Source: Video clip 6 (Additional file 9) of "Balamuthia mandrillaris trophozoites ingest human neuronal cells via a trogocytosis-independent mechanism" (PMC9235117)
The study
The authors coculture trophozoites (the vegetative stage) of Balamuthia mandrillaris, a free-living amoeba isolated from a patient, with human neuroblastoma SH-SY5Y cells. They use confocal and holotomographic microscopy to study how the amoebae interact with human cells and obtain nutrients from them.

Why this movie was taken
It is the live-imaging counterpart of snapshots of fixed cells. SH-SY5Y cells, grown as a flat monolayer, were labelled beforehand with CMFDA (green), a dye that binds amines and is used here to track protein-containing material of the human cells. The trophozoites were added without any label. Filming was on a holotomographic microscope, which could show only the CMFDA dye; the dye fades with light exposure. The file opens with a blue title slide; the last frame is a single green fluorescence view. No inhibitor is mentioned for this movie. Frame interval, total duration and scale are not given.

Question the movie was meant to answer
How is the green label of the human cells distributed over time when unlabelled amoebae are present, and does that distribution change?

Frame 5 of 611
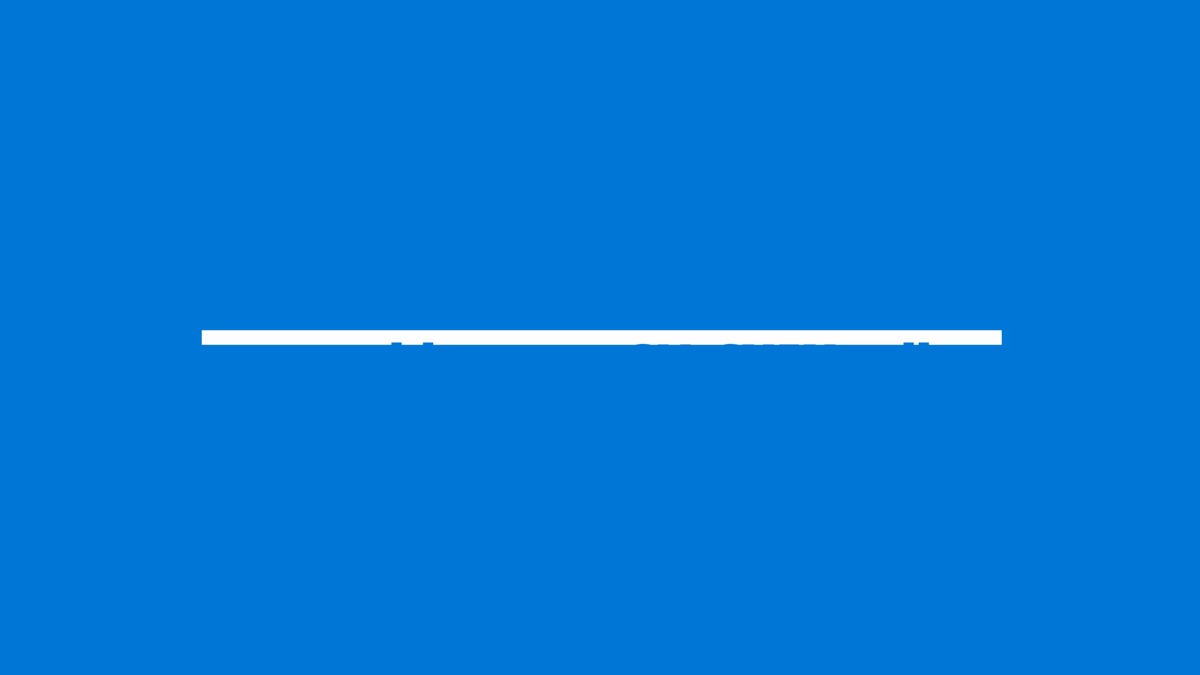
Two organisms meet in this culture: a flat monolayer of human SH-SY5Y neuroblastoma cells, and trophozoites of Balamuthia mandrillaris, the motile feeding stage of an amoeba that can cause fatal encephalitis. Balamuthia crawls with actin-driven pseudopodia and, in other work, feeds on cultured mammalian cells, which it must contact closely.

Only the human cells carry dye. CMFDA generally enters live cells as a non-fluorescent ester, is switched on by cell esterases and becomes trapped as its reactive group couples to proteins and small molecules (amines according to the background, though thiols are usually given as its main target). Its signal therefore follows human cytoplasmic material. Amoebae should start dark, so label appearing inside one would suggest transfer from the prey, whether by engulfing whole cells, biting off fragments, drawing in cytoplasm or taking up debris from lysed cells. Free dye leaking across is a weaker alternative. Loss of label from a human cell alone would be ambiguous, because damage, cytoplasm removal and photobleaching all dim it.

The state of the culture is not yet visible: this frame is a partly drawn title slide showing no cells. It provides no baseline for monolayer integrity, dye distribution or amoeba contact.

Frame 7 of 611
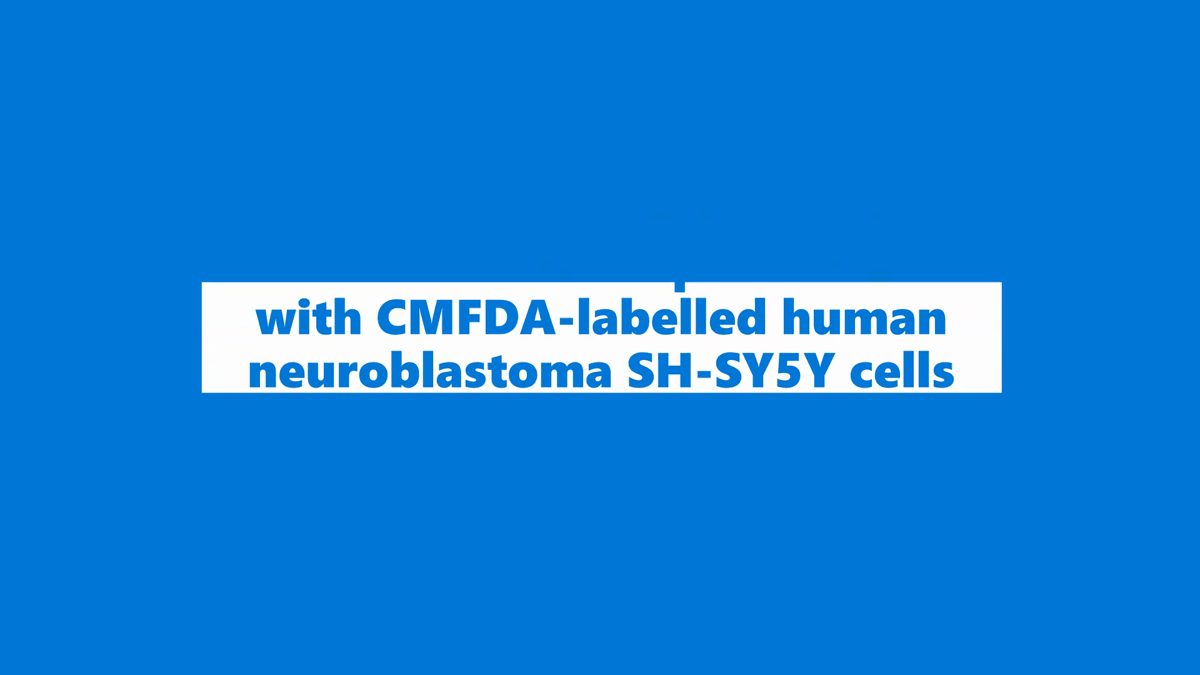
The coculture is still out of view, so neither the amoebae nor the human cells can be said to have done anything over this interval. The title slide has simply drawn further, and its text now confirms that the SH-SY5Y cells are the CMFDA-labelled partner, which supports reading the dye as a tracer of human cell material.

That direction of labelling sets what the first real image must establish. SH-SY5Y cells should carry the label through their cell bodies and any neurites, while trophozoites that have not yet fed should be dark and, with fluorescence alone, detectable only as gaps or by displacing labelled neighbours. If amoebae already contain label when filming opens, feeding probably began before recording, and the movie would then show its continuation rather than its onset.

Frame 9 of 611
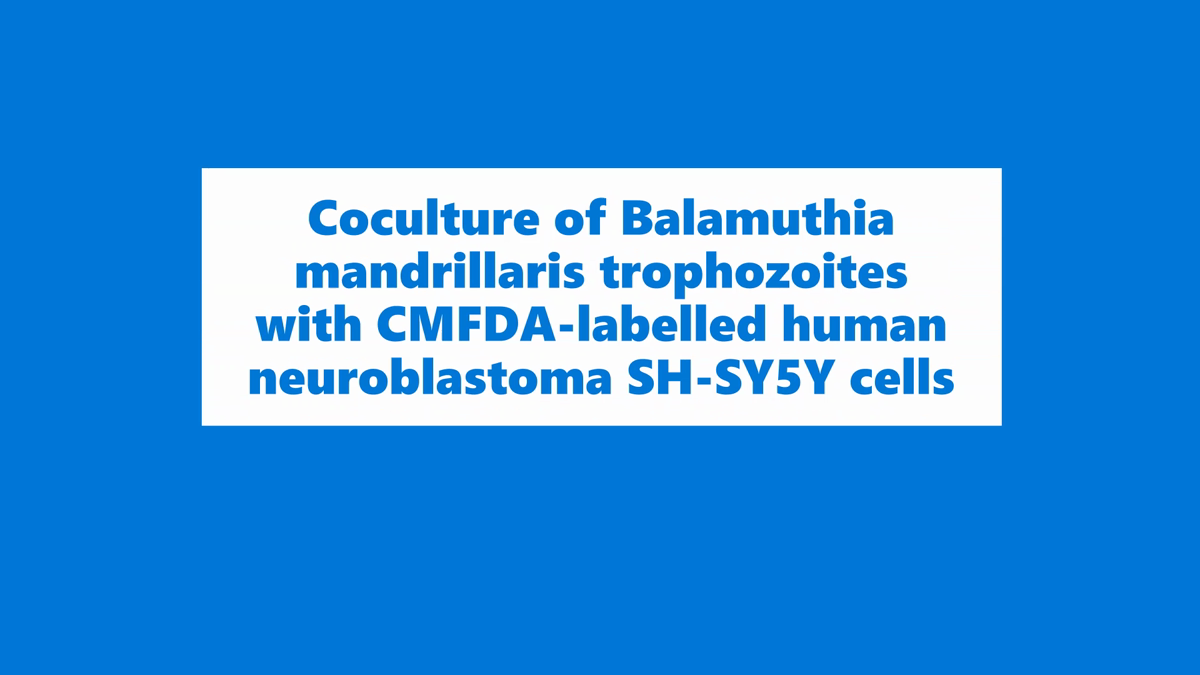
Neither the amoebae nor the human cells are in view yet, so this interval says nothing about contact, feeding or dye movement. The completed title names the partners as Balamuthia trophozoites and CMFDA-labelled SH-SY5Y cells. It confirms that the amoebae are in the active feeding stage rather than dormant cysts, so they should be able to crawl and take up material.

The title mentions no amoeba-free control. If label later declines across all human cells at a similar rate, bleaching or general dye loss would be the simpler reading. A local loss matched by a gain in a neighbouring, moving cell would point to transfer into an amoeba, because fading cannot create new signal elsewhere.

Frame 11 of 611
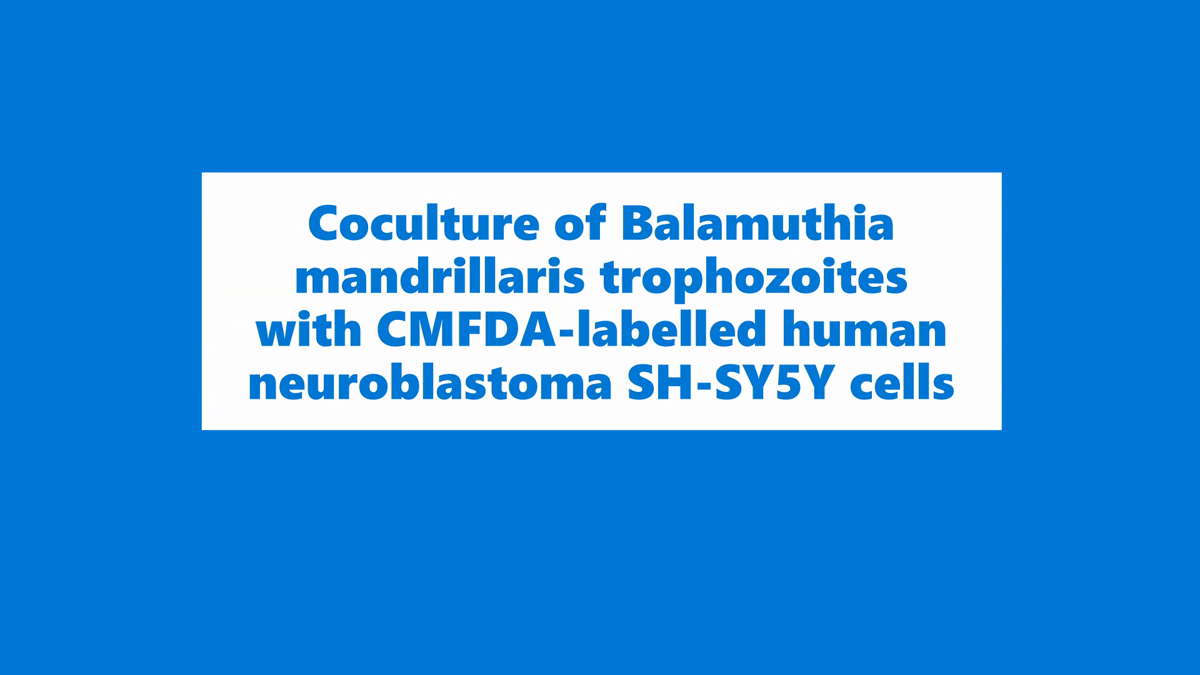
The amoebae and SH-SY5Y cells are still out of view. Only the title card has shifted, so this interval shows no biological change and gives no information about contact, feeding or the spread of CMFDA. Because title frames carry no culture time, they also cannot be counted as a delay before the amoebae begin to feed. The baseline for the human cells' label has to come from the first fluorescence image, and even that may follow an unknown period of coculture.

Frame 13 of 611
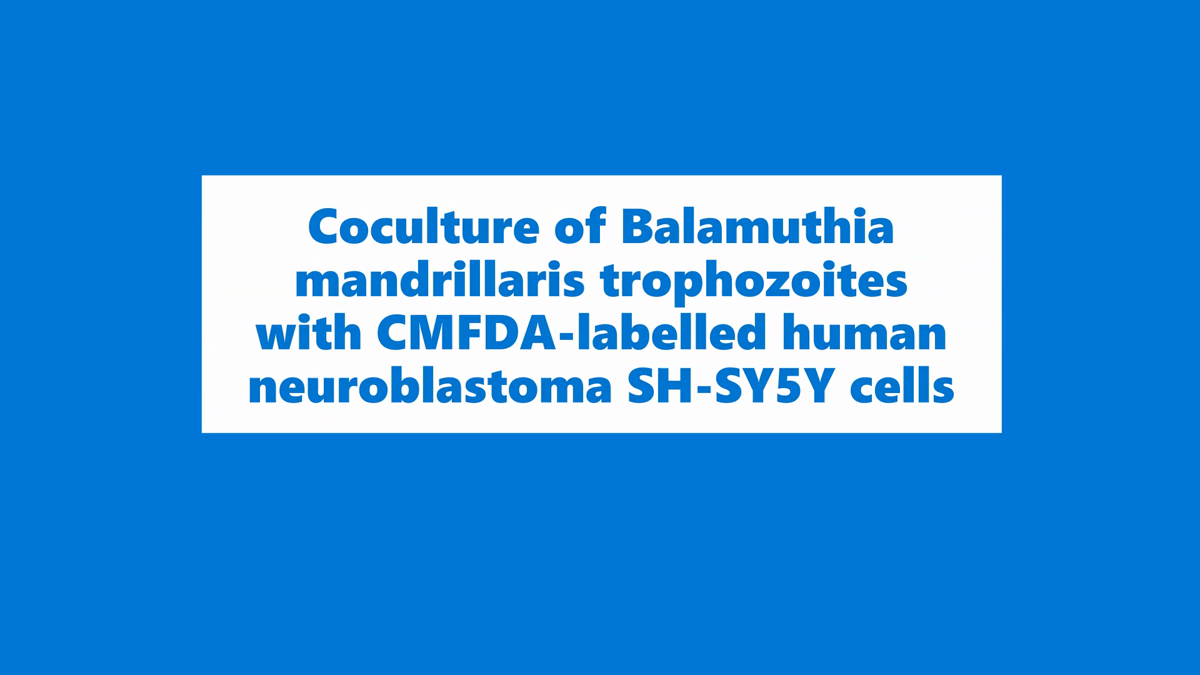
Neither the amoebae nor the SH-SY5Y cells have come into view, because the title card is still on screen. The interval therefore shows no change in the living system and cannot tell us whether trophozoites have reached the monolayer, fed, or taken up any CMFDA-labelled material. The starting state of both partners, and the intensity of the human cells' label before imaging light begins to fade it, remain unknown.

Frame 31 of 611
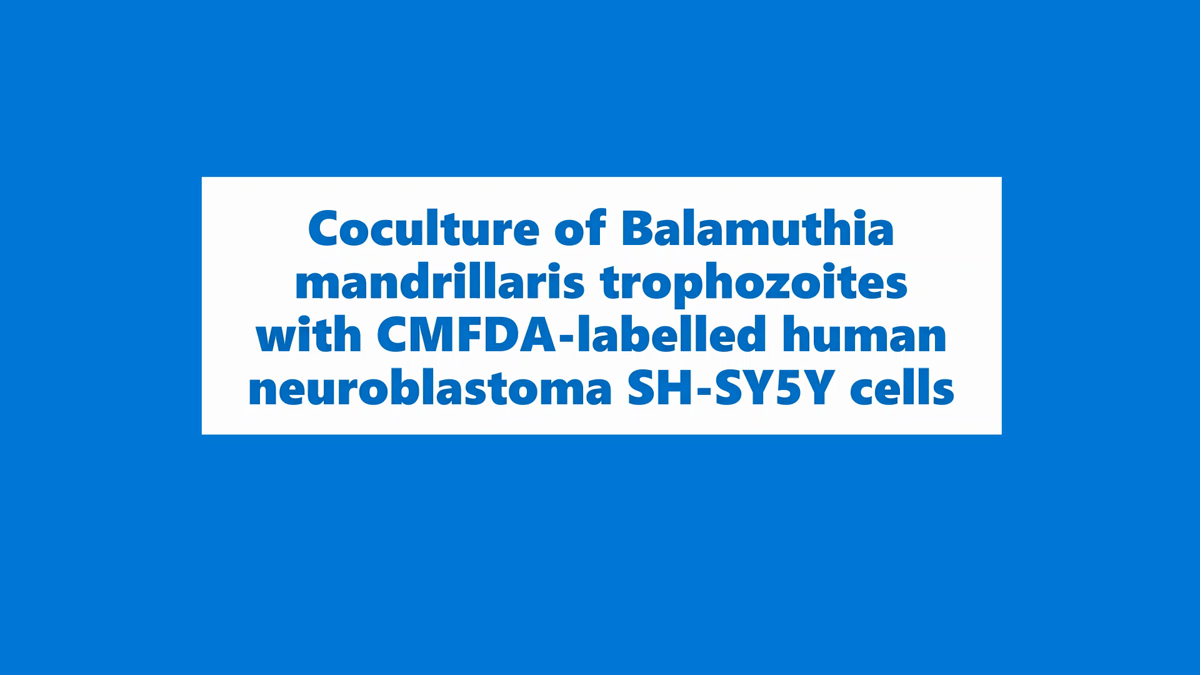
The amoebae and SH-SY5Y cells remain out of view through frame 31, where the title card still fills the picture, so the living system shows no change. This stretch cannot tell us whether trophozoites have touched the monolayer, damaged it or taken up CMFDA-labelled material.

One limit for later frames follows from the labelling. CMFDA marks material throughout the human cell rather than one organelle or protein, so label reaching an amoeba would show that human cell contents had moved, but not by itself which molecules moved or whether the amoeba digested them. The form of any signal would help: discrete bright bodies inside a trophozoite would suit packaged fragments in food vacuoles, whereas a diffuse glow would suit soluble material or released dye.

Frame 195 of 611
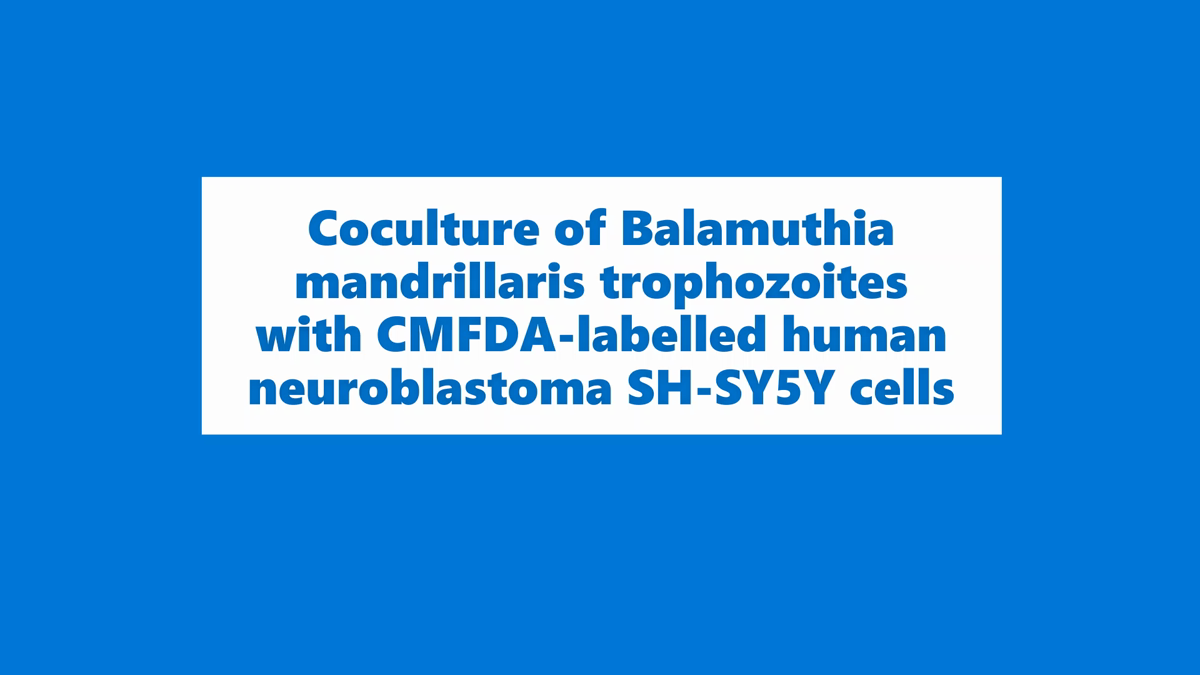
The amoebae and SH-SY5Y cells are still out of view at frame 195, where the same title card is showing, so the living system shows no change. Nothing here indicates whether trophozoites have reached the monolayer, damaged it or acquired CMFDA-labelled material.

With about a third of the file gone, the cells' behaviour has to be read from the remaining footage alone, and the title frames add nothing to the culture's own timeline. When fluorescence appears, the first thing to establish is whether the label still outlines a continuous sheet of human cells or is already broken up by dark gaps. Such gaps could be unlabelled amoebae, but they could equally be bare substrate left by retracted or lost human cells; a gap that crawls and changes shape would favour an amoeba.

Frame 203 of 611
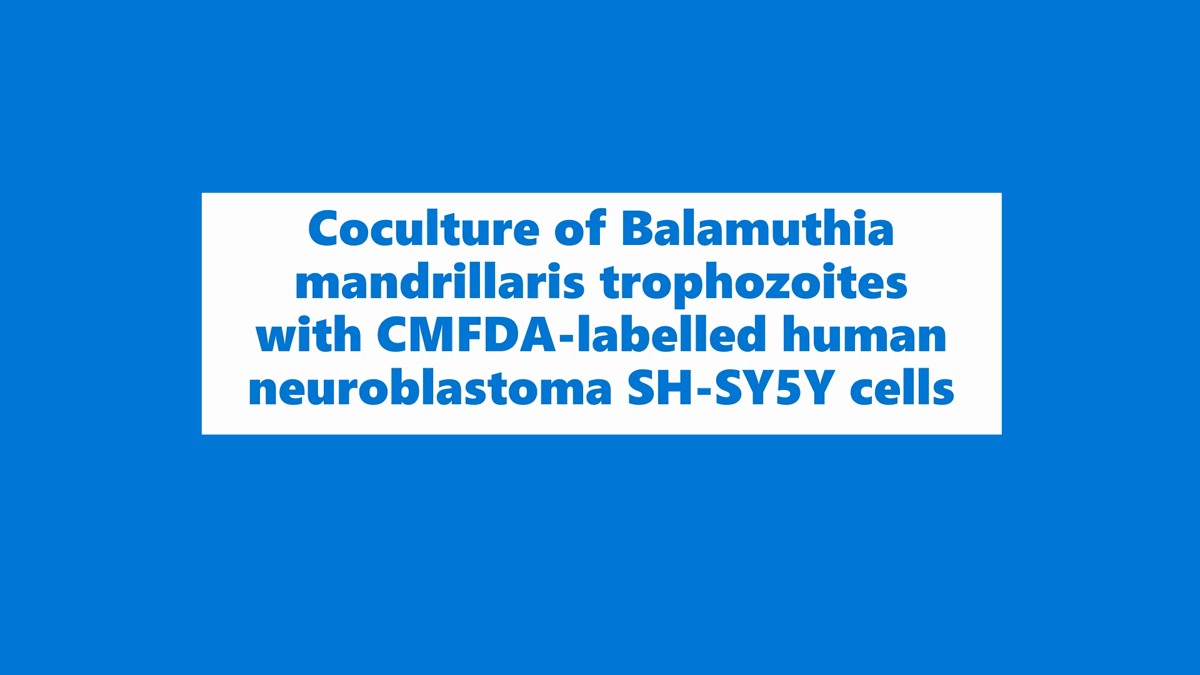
The amoebae and SH-SY5Y cells remain out of view at frame 203. Only the title panel has begun to close, so the living system shows no change, and nothing can be said about contact, feeding or the movement of CMFDA-labelled material.

If the title is now giving way to the culture, the first image will show a coculture of unknown age, because neither the title nor the background says how long the trophozoites had been with the human cells before filming. Bright and dark areas in that image should therefore be treated as the state at the start of recording, not as the untouched monolayer. Only changes from that point on, such as labelled material shifting from a human cell into a moving body, could be ascribed to events during the movie.

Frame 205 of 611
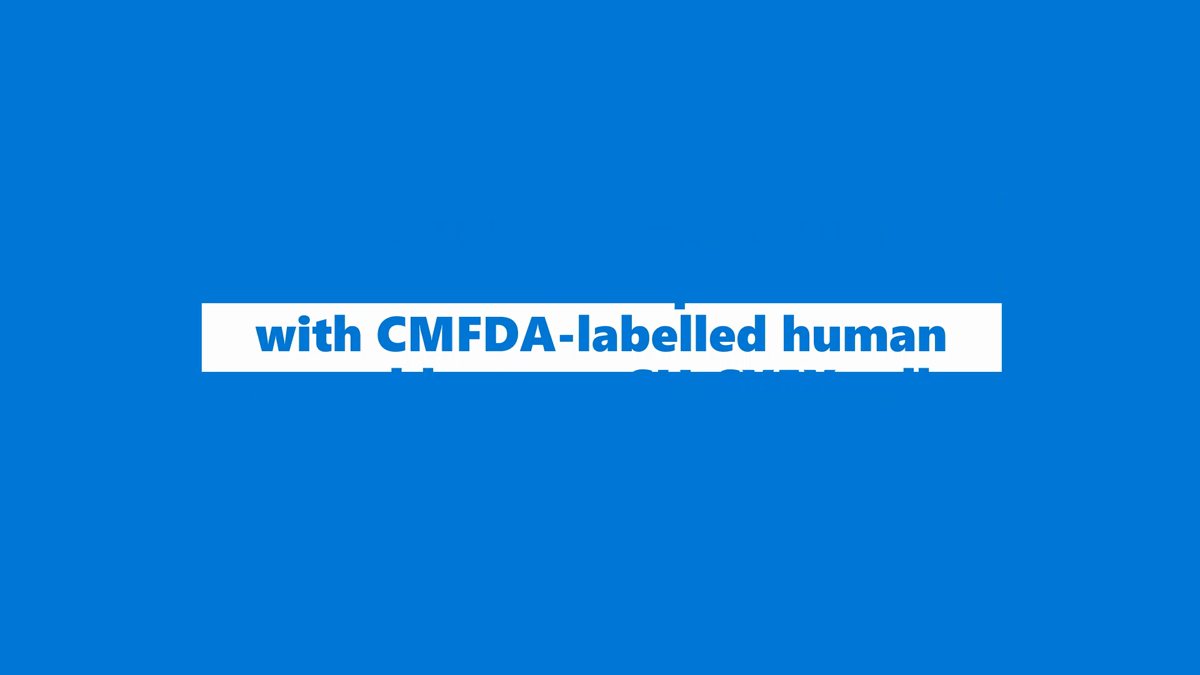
The amoebae and SH-SY5Y cells are still out of view at frame 205. Only the title panel has closed further, so the living system shows no change, and contact, feeding and the movement of CMFDA-labelled material all remain untested.

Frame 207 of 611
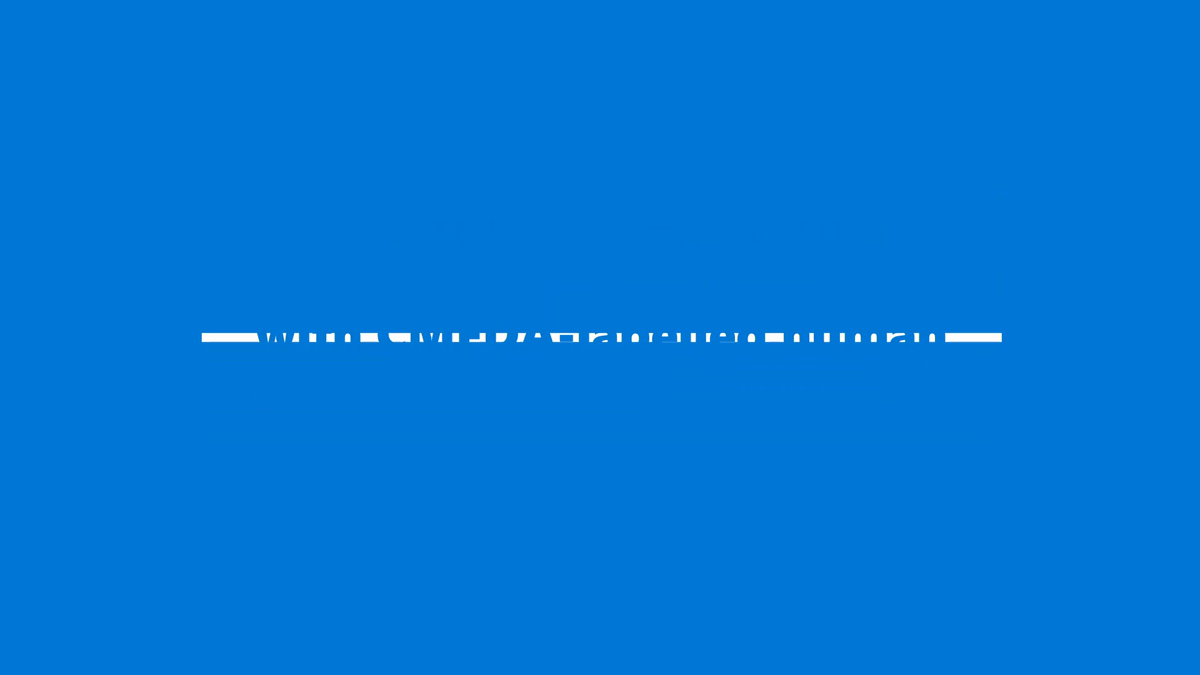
The amoebae and SH-SY5Y cells are still out of view at frame 207, where the title panel has shrunk almost to nothing, so the living system shows no change. The state of the monolayer, the position of the trophozoites and the starting distribution of CMFDA-labelled material all remain unknown, and this interval neither supports nor weakens the idea that label passes from human cells into amoebae.

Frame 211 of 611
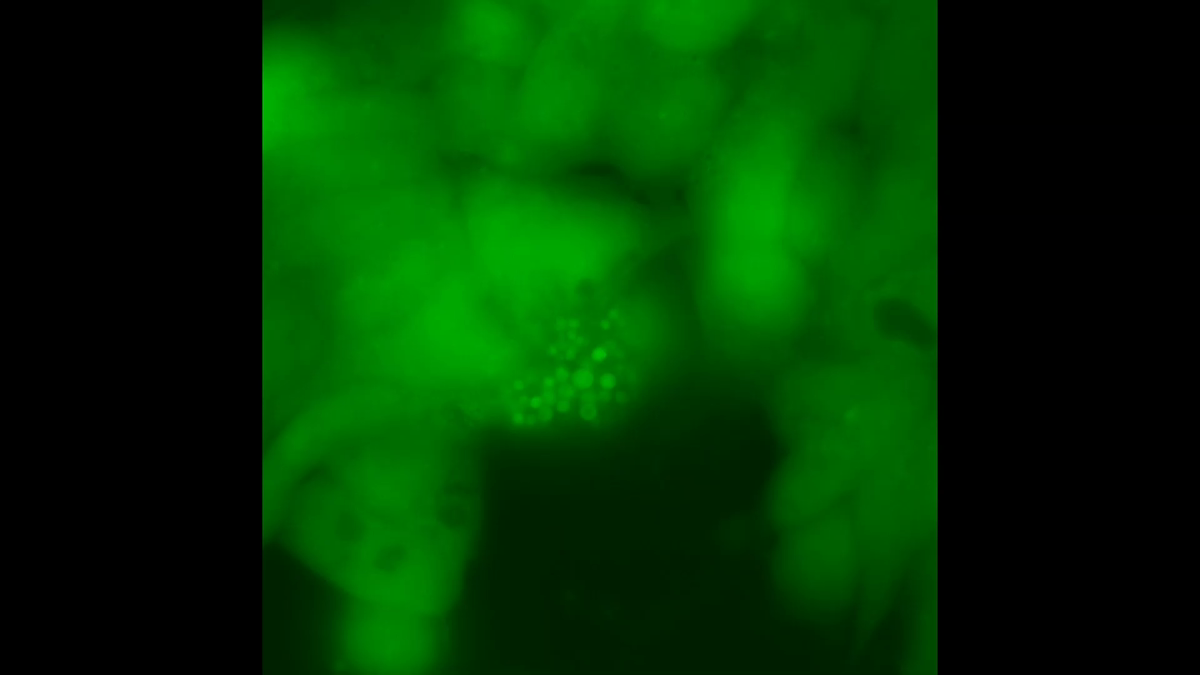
The human cells come into view with CMFDA spread diffusely through crowded cell bodies, as expected for a dye trapped throughout the cytoplasm. Beside a dark, cell-free gap, however, the label is packed into about thirty discrete round bodies of unequal size. They sit within a dimly labelled, rounded patch about as wide as one human cell body, whose smooth convex margin faces the gap and extends slightly beyond the bodies. On the monolayer side a few round label-poor spaces border the patch, and along one flank a band of diffuse label still joins it to the neighbouring human cells.

Such a patch looks like one cell filled with labelled vacuoles, probably an unlabelled trophozoite lying against the human cells with human material in its food vacuoles. If so, feeding began before recording. The margin alone does not identify the cell, because a vesiculating or dying human cell could look similar, and part of the dim glow may come from bodies out of focus. Bodies that jostle within a cell that changes shape would favour an amoeba. The gap may be bare substrate, and one image cannot show whether amoebae cleared it. Rounded unlabelled areas inside a nearby labelled cell are probably vacuoles or other dye-poor compartments.

